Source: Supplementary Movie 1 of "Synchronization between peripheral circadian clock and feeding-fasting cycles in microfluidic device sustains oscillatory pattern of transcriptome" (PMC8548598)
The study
The authors grow fibroblasts in microfluidic chips, where the timing of medium, glucose and insulin delivery can be controlled, and record clock gene expression to test how such cyclic signals act on the cells' own circadian clock.

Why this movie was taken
It belongs to the first tests of the chip, comparing two medium-delivery schedules imaged at the same time. The cells are immortalized mouse ear fibroblasts carrying a PER2::LUC luciferase reporter; the greyscale signal is bioluminescence (brighter means more reporter light), taken in the dark with luciferin in the medium. Two separate parallel culture chambers are in view. Left (chamber 1): medium changed once every 24 h. Right (chamber 2): medium changed once every hour. Images were captured every 30 min for 6.5 days; the printed clock is in days (0.5 d in the first frame, 6.5 d in the last). Scale bar 1 mm. The movie's description does not say how the cells were synchronized at the start.

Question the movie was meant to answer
How does the bioluminescence signal behave over time and across each chamber under the two medium-change frequencies?

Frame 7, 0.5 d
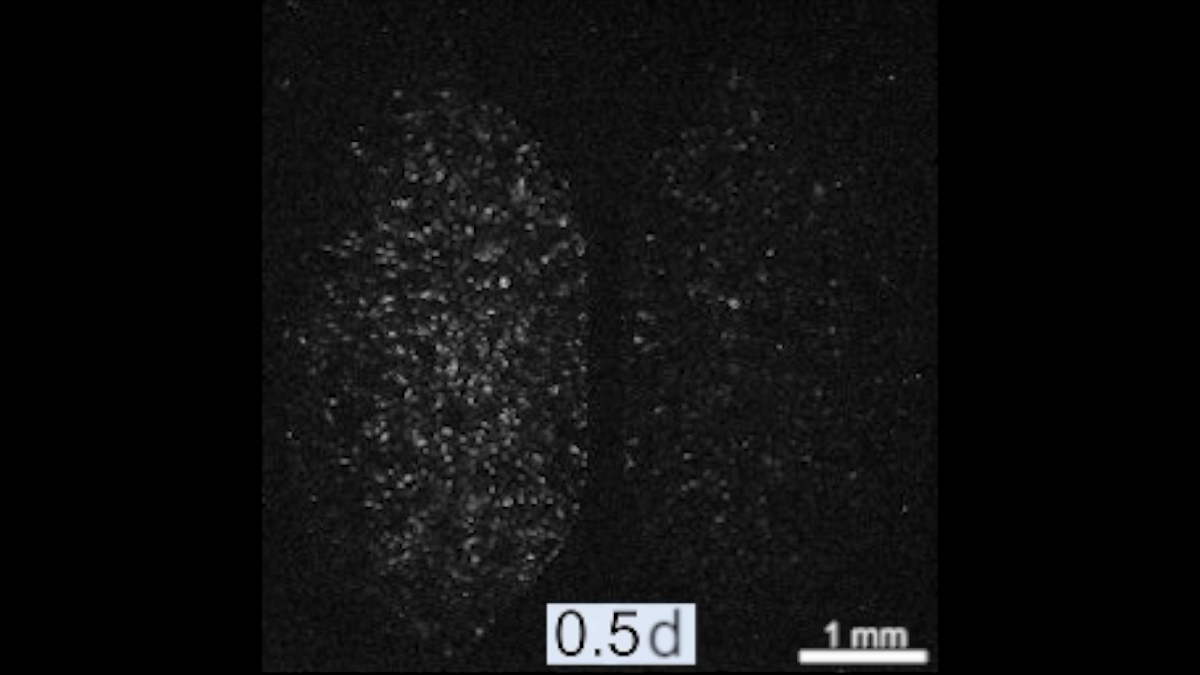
Each fibroblast here runs its own circadian clock. CLOCK and BMAL1 drive transcription of Per and Cry, and the PER and CRY proteins build up over hours, enter the nucleus, repress their own transcription and are then degraded, a loop of about 24 h. PER2::LUC follows that rise and fall as light, provided the cell has luciferin, ATP and oxygen. In culture, such clocks keep cycling cell by cell but drift apart unless a shared cue aligns them. Fresh medium can be that cue: serum resets fibroblast clocks, and insulin quickly raises PER2::LUC and shifts its phase, whereas added glucose did not raise it in one fibroblast study (PMC6506277). The experiment asks whether one pulse a day, which gives a daily time signal, and hourly renewal, which keeps conditions nearly constant, leave different population rhythms.

At 0.5 d, many cells in the once-a-day chamber contain PER2::LUC, glowing as separate points across the whole culture area but at unequal strength, which could reflect differing phase, reporter level or local crowding. In the hourly chamber only scattered cells rise above background. That population may be near its PER2 trough, out of phase internally, sparser, or simply making less reporter. A single time point cannot separate these, nor show whether either chamber is rhythmic.

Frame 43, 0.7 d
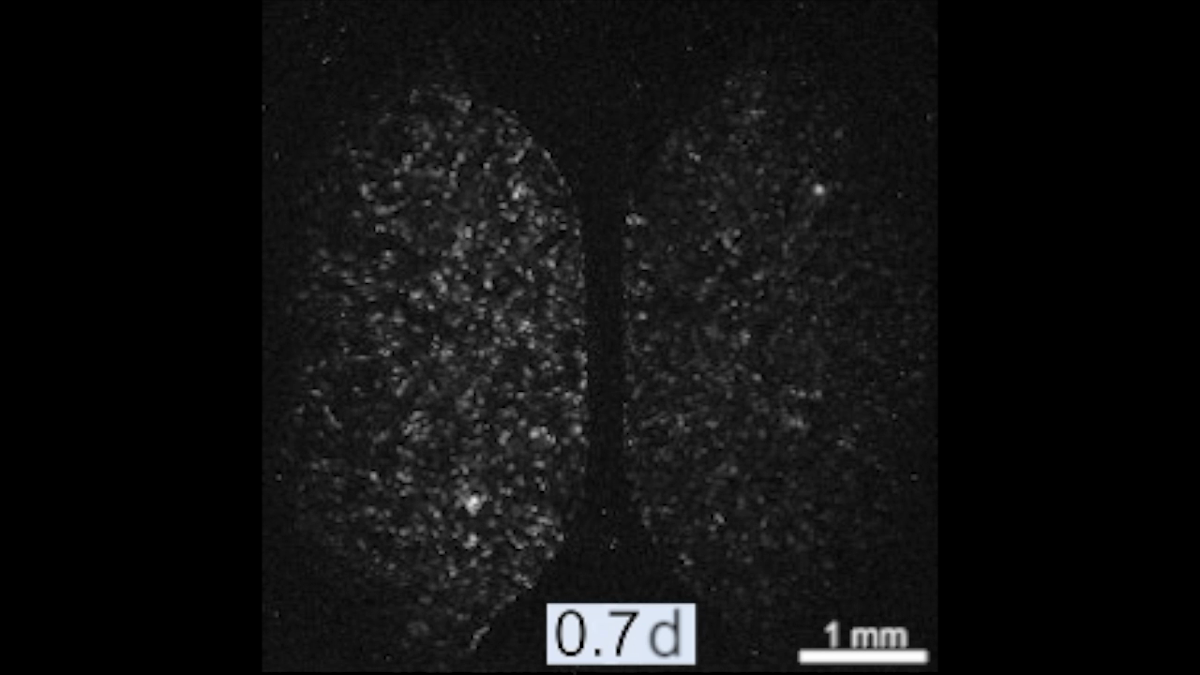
The fibroblasts in the hourly chamber are now accumulating PER2::LUC. Over roughly five hours their light doubles, faint signal fills in across most of their culture area, and cells lining the wall nearest the other chamber become visible. Living cells were therefore present where little showed before, which weakens the idea that this chamber was simply sparse; growth is too slow to explain such a widespread gain. Many clocks there were probably leaving their PER2 trough, with transcription and translation outpacing PER2 degradation, though recovery from loading could also raise reporter output.

The once-a-day population is almost steady at first, then turns upward and ends about a fifth brighter. Cells along its inner wall and periphery gain, those in the middle lose some light first, and one lower cluster brightens steadily. Its glowing points have rearranged, as expected if individual reporter levels rise and fall at different times, or if fibroblasts crawl. The late brightening occurs in both chambers, so a shared influence such as temperature or initial handling remains possible. Neither chamber has yet completed a cycle.

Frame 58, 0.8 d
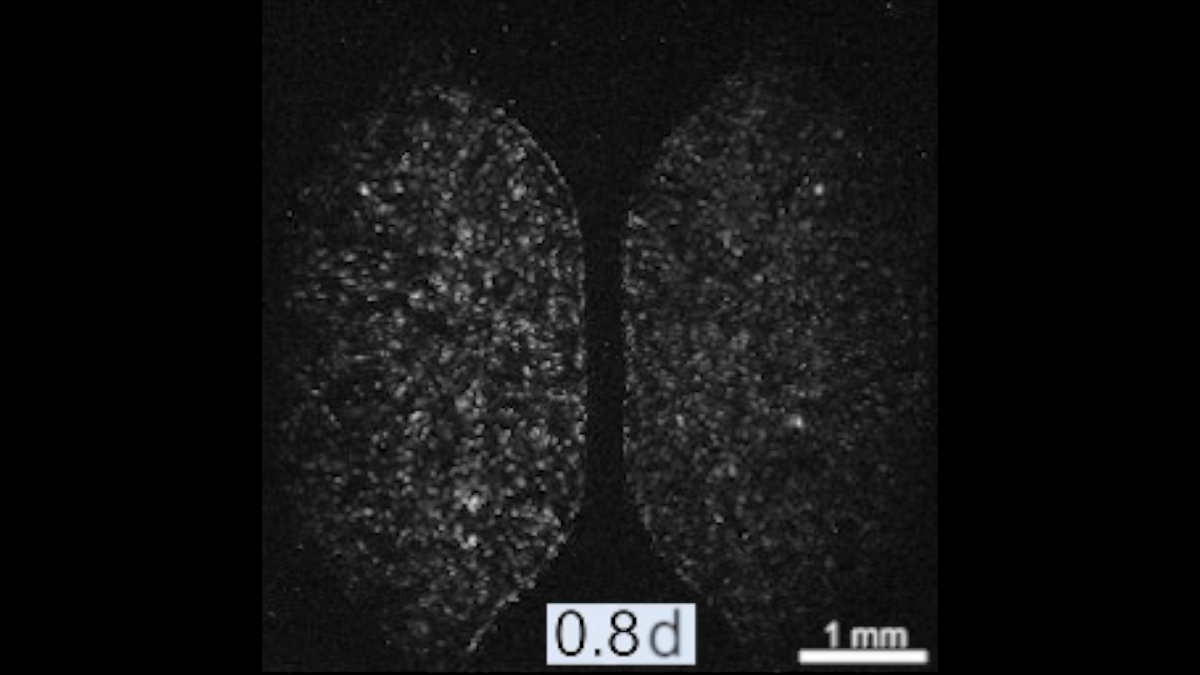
Both fibroblast populations are now on a rising limb. The hourly-fed cells gain fastest: over about two hours their light grows by half, weak signal thickens between the brighter cells and along the wall facing the other chamber, and most of that population glows faintly and rather evenly. If these clocks were at random phases, rising and falling cells would largely cancel, so a broad rise suggests that many are climbing together. A general gain in luciferase output, for example as cells recover from loading, would look similar; a later, equally broad fall would favour the clock.

The once-a-day population stays brighter and also gains about a fifth, across nearly its whole chamber, so many of its clocks are probably accumulating PER2 as well. Its lower bright cluster fades while dimmer neighbours fill in; that cluster is probably past its own peak. Because both chambers rise at once, a common start, such as plating or loading at the same time, could have set both, and a shared handling effect remains possible. Neither has yet shown a cycle.

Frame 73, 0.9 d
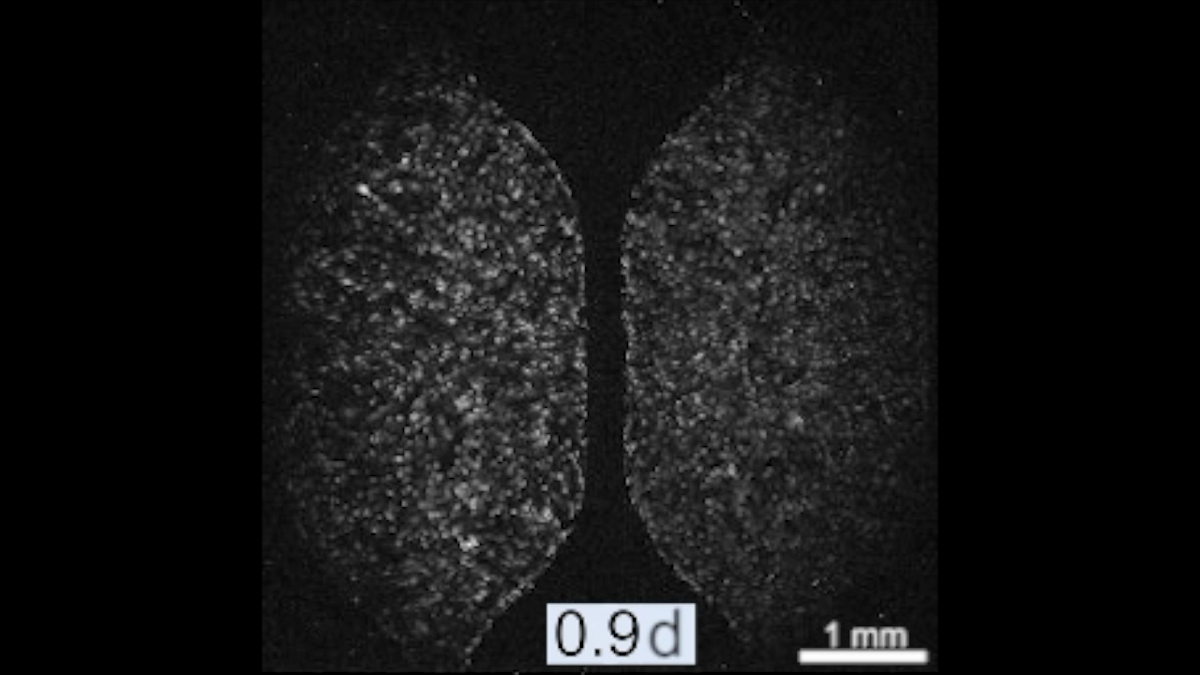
The fibroblasts in both chambers keep adding PER2::LUC. Over about two hours the hourly-fed cells brighten by roughly 40%, across the middle of their chamber and along the wall facing its neighbour. Their gain now spans roughly ten hours since the first frame, about the length of a circadian rising limb, so synthesis probably still outpaces PER2 degradation in most cells. Slow recovery of reporter output is not excluded until a fall appears.

The two brightest spots in that chamber fade while cells around them brighten. These few cells or small clusters are therefore not following the majority. They may be past their own PER2 peak, or stressed or detaching; a later return of light would favour the clock.

The once-a-day population also brightens, by about a quarter, and the signal spreads more evenly among its cells. It is therefore climbing rather than resting on a plateau, with many clocks probably in the same part of the cycle as their neighbours. The brightness gap between chambers narrows because the hourly-fed cells rise faster from a lower start.

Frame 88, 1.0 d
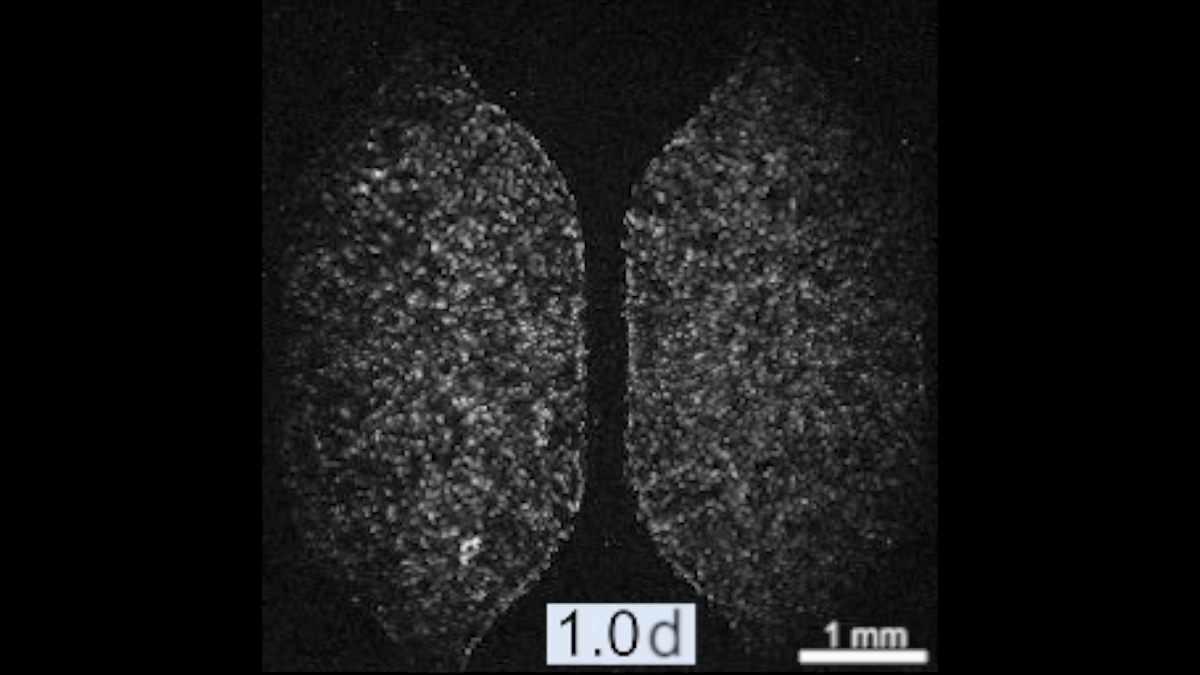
The hourly-fed fibroblasts are still gaining PER2::LUC, through the whole chamber and most clearly in its middle, where many separate cells now stand out. Their light has risen by another fifth to a quarter and nearly matches that of the once-a-day population. Their rise now spans about half a day. No fall has begun, so most of these clocks are probably still on the rising limb or close to their peak, while a slow recovery of luciferase output remains possible. The formerly brightest spots in this chamber now barely exceed their neighbours, because they have faded while the neighbours caught up.

The once-a-day population gains only about a tenth more. It has about doubled since its low near 0.6 d and its climb is slowing, as expected if PER2 loss is beginning to balance synthesis near a peak; nothing resembles an abrupt response to a medium change. One small lower cluster stays bright, perhaps because its cells are crowded or carry more reporter. Both populations dim toward their outer sides in mirror fashion, which could be uneven light collection rather than a clock difference.

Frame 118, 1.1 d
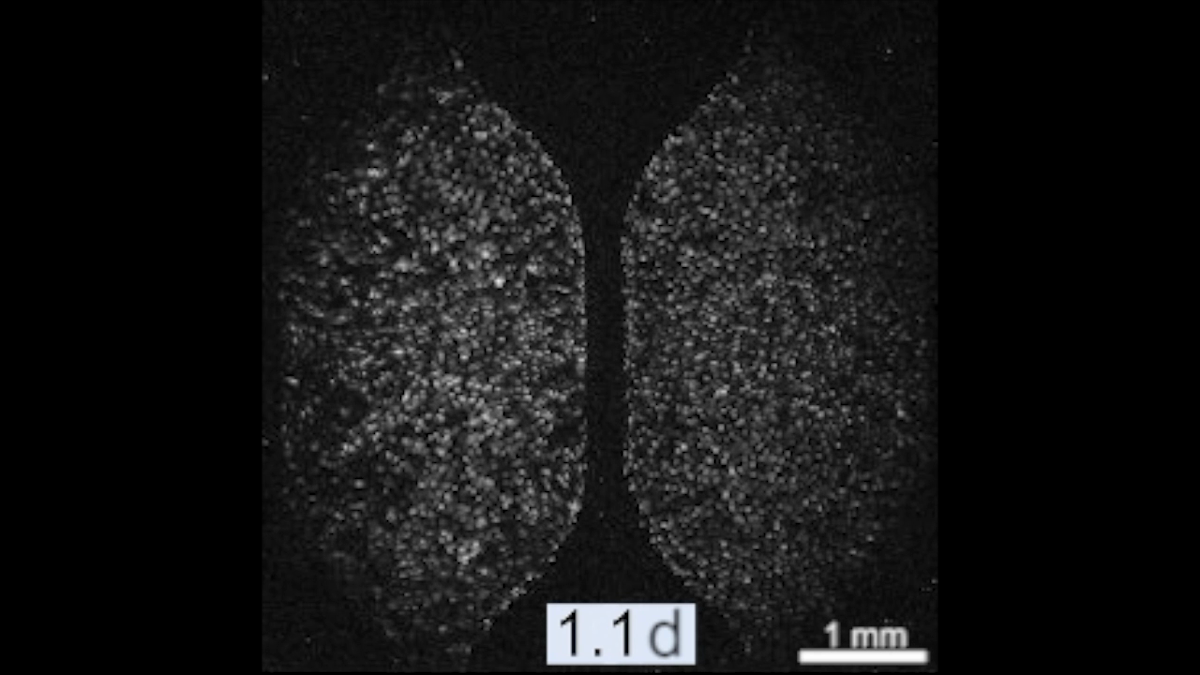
The hourly-fed fibroblasts pass their first PER2 peak and turn down together. Their light climbs until just under 1.1 d, briefly exceeding that of the once-a-day chamber, then falls by about a third within two hours, so the even glow breaks into separate dimmer points. A shared and rapid turn suggests that many of these clocks are in similar phase, with PER2 degradation now outpacing synthesis as PER and CRY repress Per transcription. This weakens simple recovery of luciferase output, which should level off rather than reverse. Luciferin depletion is also unlikely with hourly renewal.

The once-a-day population reaches a broad maximum at nearly the same time, about 1.0 to 1.1 d, but gives up only about a tenth and is again the brighter one. A fall this unequal argues against a common temperature or detection change. Its central upper cells are already dimming while outer cells at mid-height hold or gain slightly, and the bright lower cluster fades into its surroundings. A blunt peak of this kind fits cells peaking at a wider range of times.

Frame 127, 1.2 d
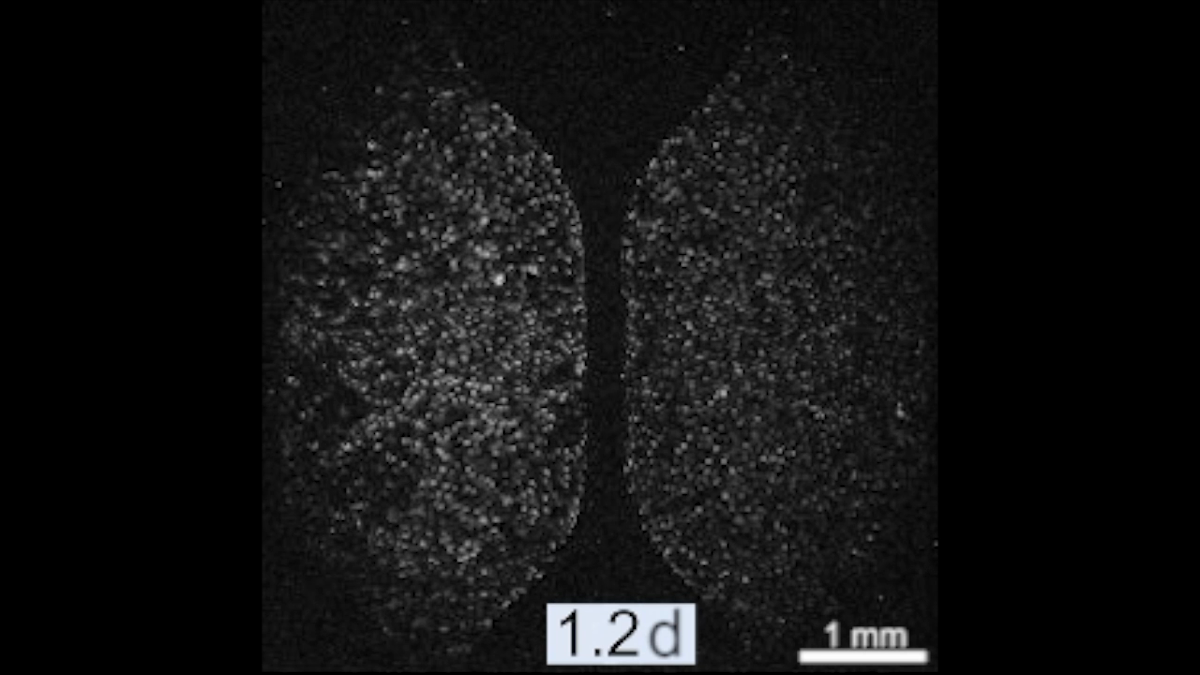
The hourly-fed fibroblasts are now losing PER2::LUC as a population. Their light drops by about another third in little more than an hour, from the wall facing the other chamber through to the middle, leaving dim separate cells. Because the drop has continued and is shared, it supports a real PER2 peak just before 1.1 d. In other work, PER2 is phosphorylated by CK1 and cleared by the proteasome while PER and CRY hold down new transcription; that probably explains this descent.

The once-a-day population dims too, but only by about a tenth. The loss is clearest in its centre and along its inner wall, while outer cells at mid-height barely change, so those outer clocks may be running later. Luciferin running low could contribute but should dim all regions alike. A shared detection change could contribute as well, but cannot explain the earlier, deeper fall in the hourly chamber. The dark patches among the once-a-day cells stay in place, so some may be cell-poor areas rather than groups at a different phase.

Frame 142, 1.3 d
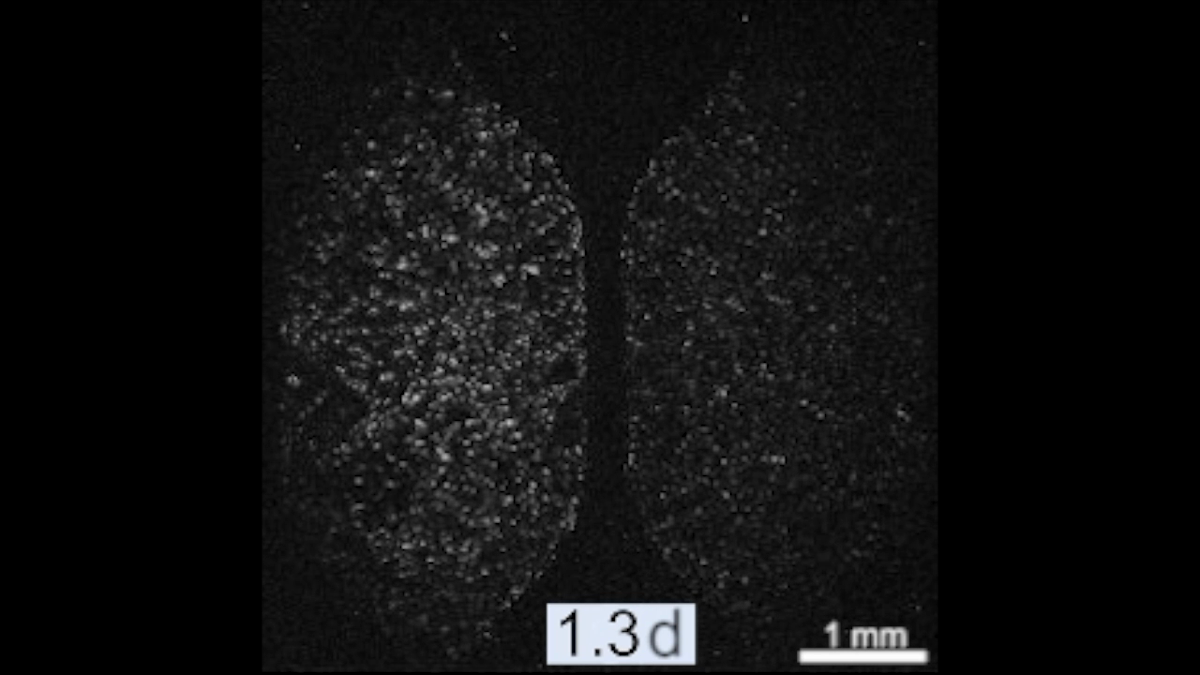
The hourly-fed fibroblasts continue down the falling limb, losing PER2::LUC across the whole chamber until mostly faint, scattered cells remain. Their light is now about a quarter of its peak, though still nearly twice that at 0.5 d. The fall has lasted between five and six hours without a pause, as expected if PER2 is being cleared while its transcription stays repressed. Together with the earlier rise, this makes a shared clock cycle the best explanation, but only a second rise would show that the cells survive and keep cycling.

The once-a-day population loses light more slowly. Many individual cells stay bright while weaker signal between them fades, and outer cells at mid-height hardly dim, so its clocks are probably more spread in phase. Falling luciferin could also contribute, though it should dim bright and faint cells alike. The dark patch beside the wall facing the other chamber widens with a sharp border, so those fibroblasts may be pulling back or detaching, or dimming together; bioluminescence cannot tell which.

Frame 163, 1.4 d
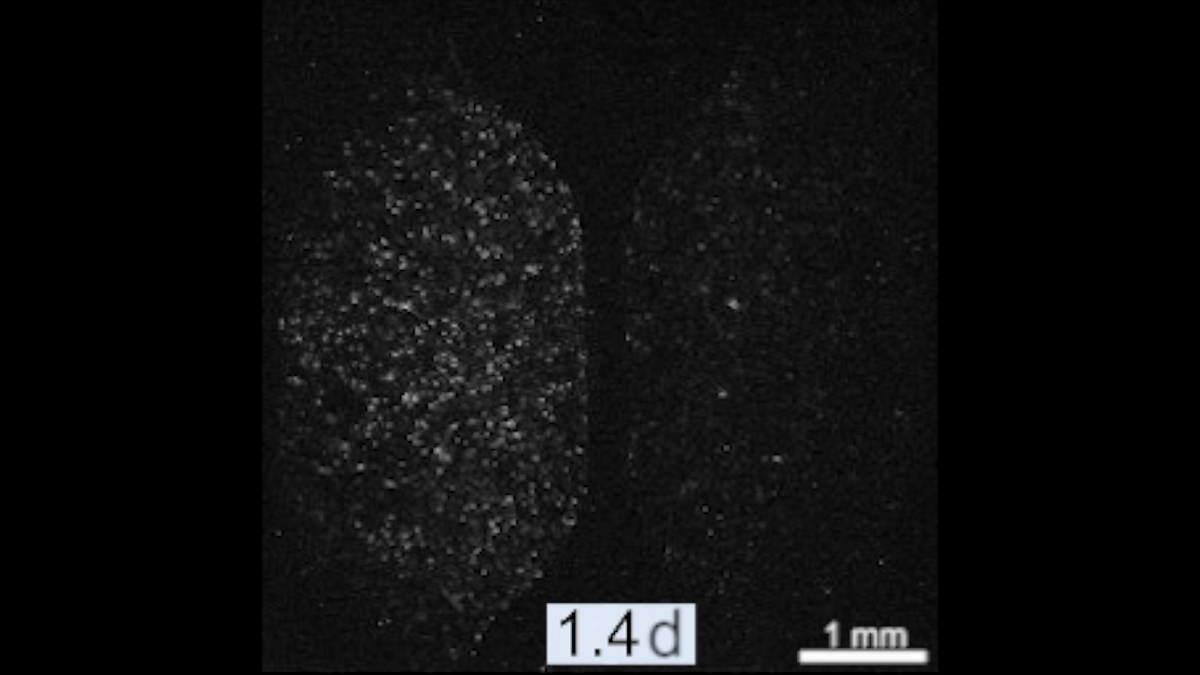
The hourly-fed fibroblasts are approaching their PER2 trough. Over two to three hours most of them sink close to background, leaving a faint outline of the population, so PER2 loss still exceeds synthesis in nearly all cells. From the dim start at 0.5 d, through the peak, to this low takes about 0.9 d, roughly one circadian cycle, although the true trough may not have been reached. A few isolated points resist, and one near the middle brightens while its neighbours fade. That cell or small cluster may be out of phase or have unusually high reporter output.

The once-a-day population now dims steadily too, in bright cells as well as weak ones, yet stays clearly brighter. A later or less synchronous falling limb fits, but so does luciferin depletion; an abrupt gain at medium renewal would favour the latter. Faint cells now occupy much of the dark patch beside the inner wall, so the earlier suggestion of retreat or detachment there looks less likely.

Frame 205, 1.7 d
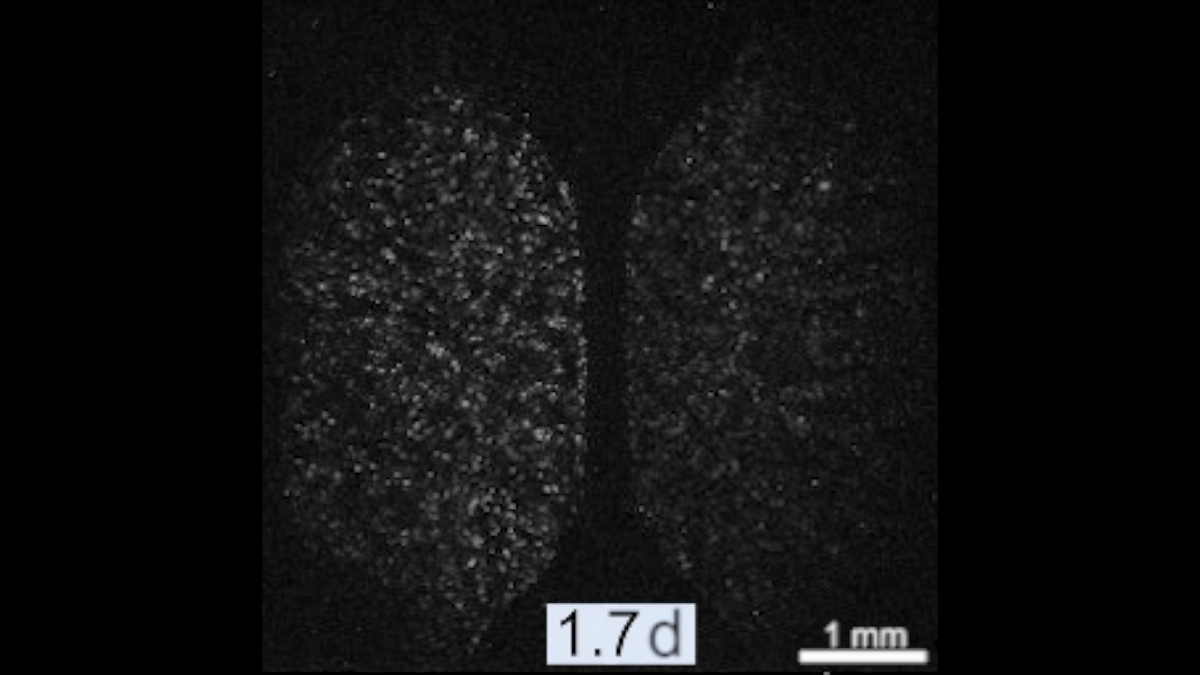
The hourly-fed fibroblasts have turned from trough to a second rising limb. They stay faint until about 1.5 d, then PER2::LUC returns gradually across the chamber, more than doubling from its low. This second broad rise shows that cells survived the dark phase and makes a shared circadian cycle much more convincing. Repression by PER and CRY has probably lifted enough for CLOCK and BMAL1 to drive Per again. Lows near 0.5 and 1.5 d suggest a period close to one day.

The once-a-day population bottoms at nearly the same time, well above its neighbour's trough, then recovers by about a third. With a low near 0.6 d and a peak near 1.0 d, it too has now completed one roughly daily cycle, with a smaller relative swing. Its pattern of bright cells turns over gradually around this low, as some cells fade while others brighten. Such turnover fits cells reaching trough at different times and needs no medium disturbance. No sudden jump in light appears, so luciferin depletion gains little support. A shallower cycle from cells with more mixed phases fits better.

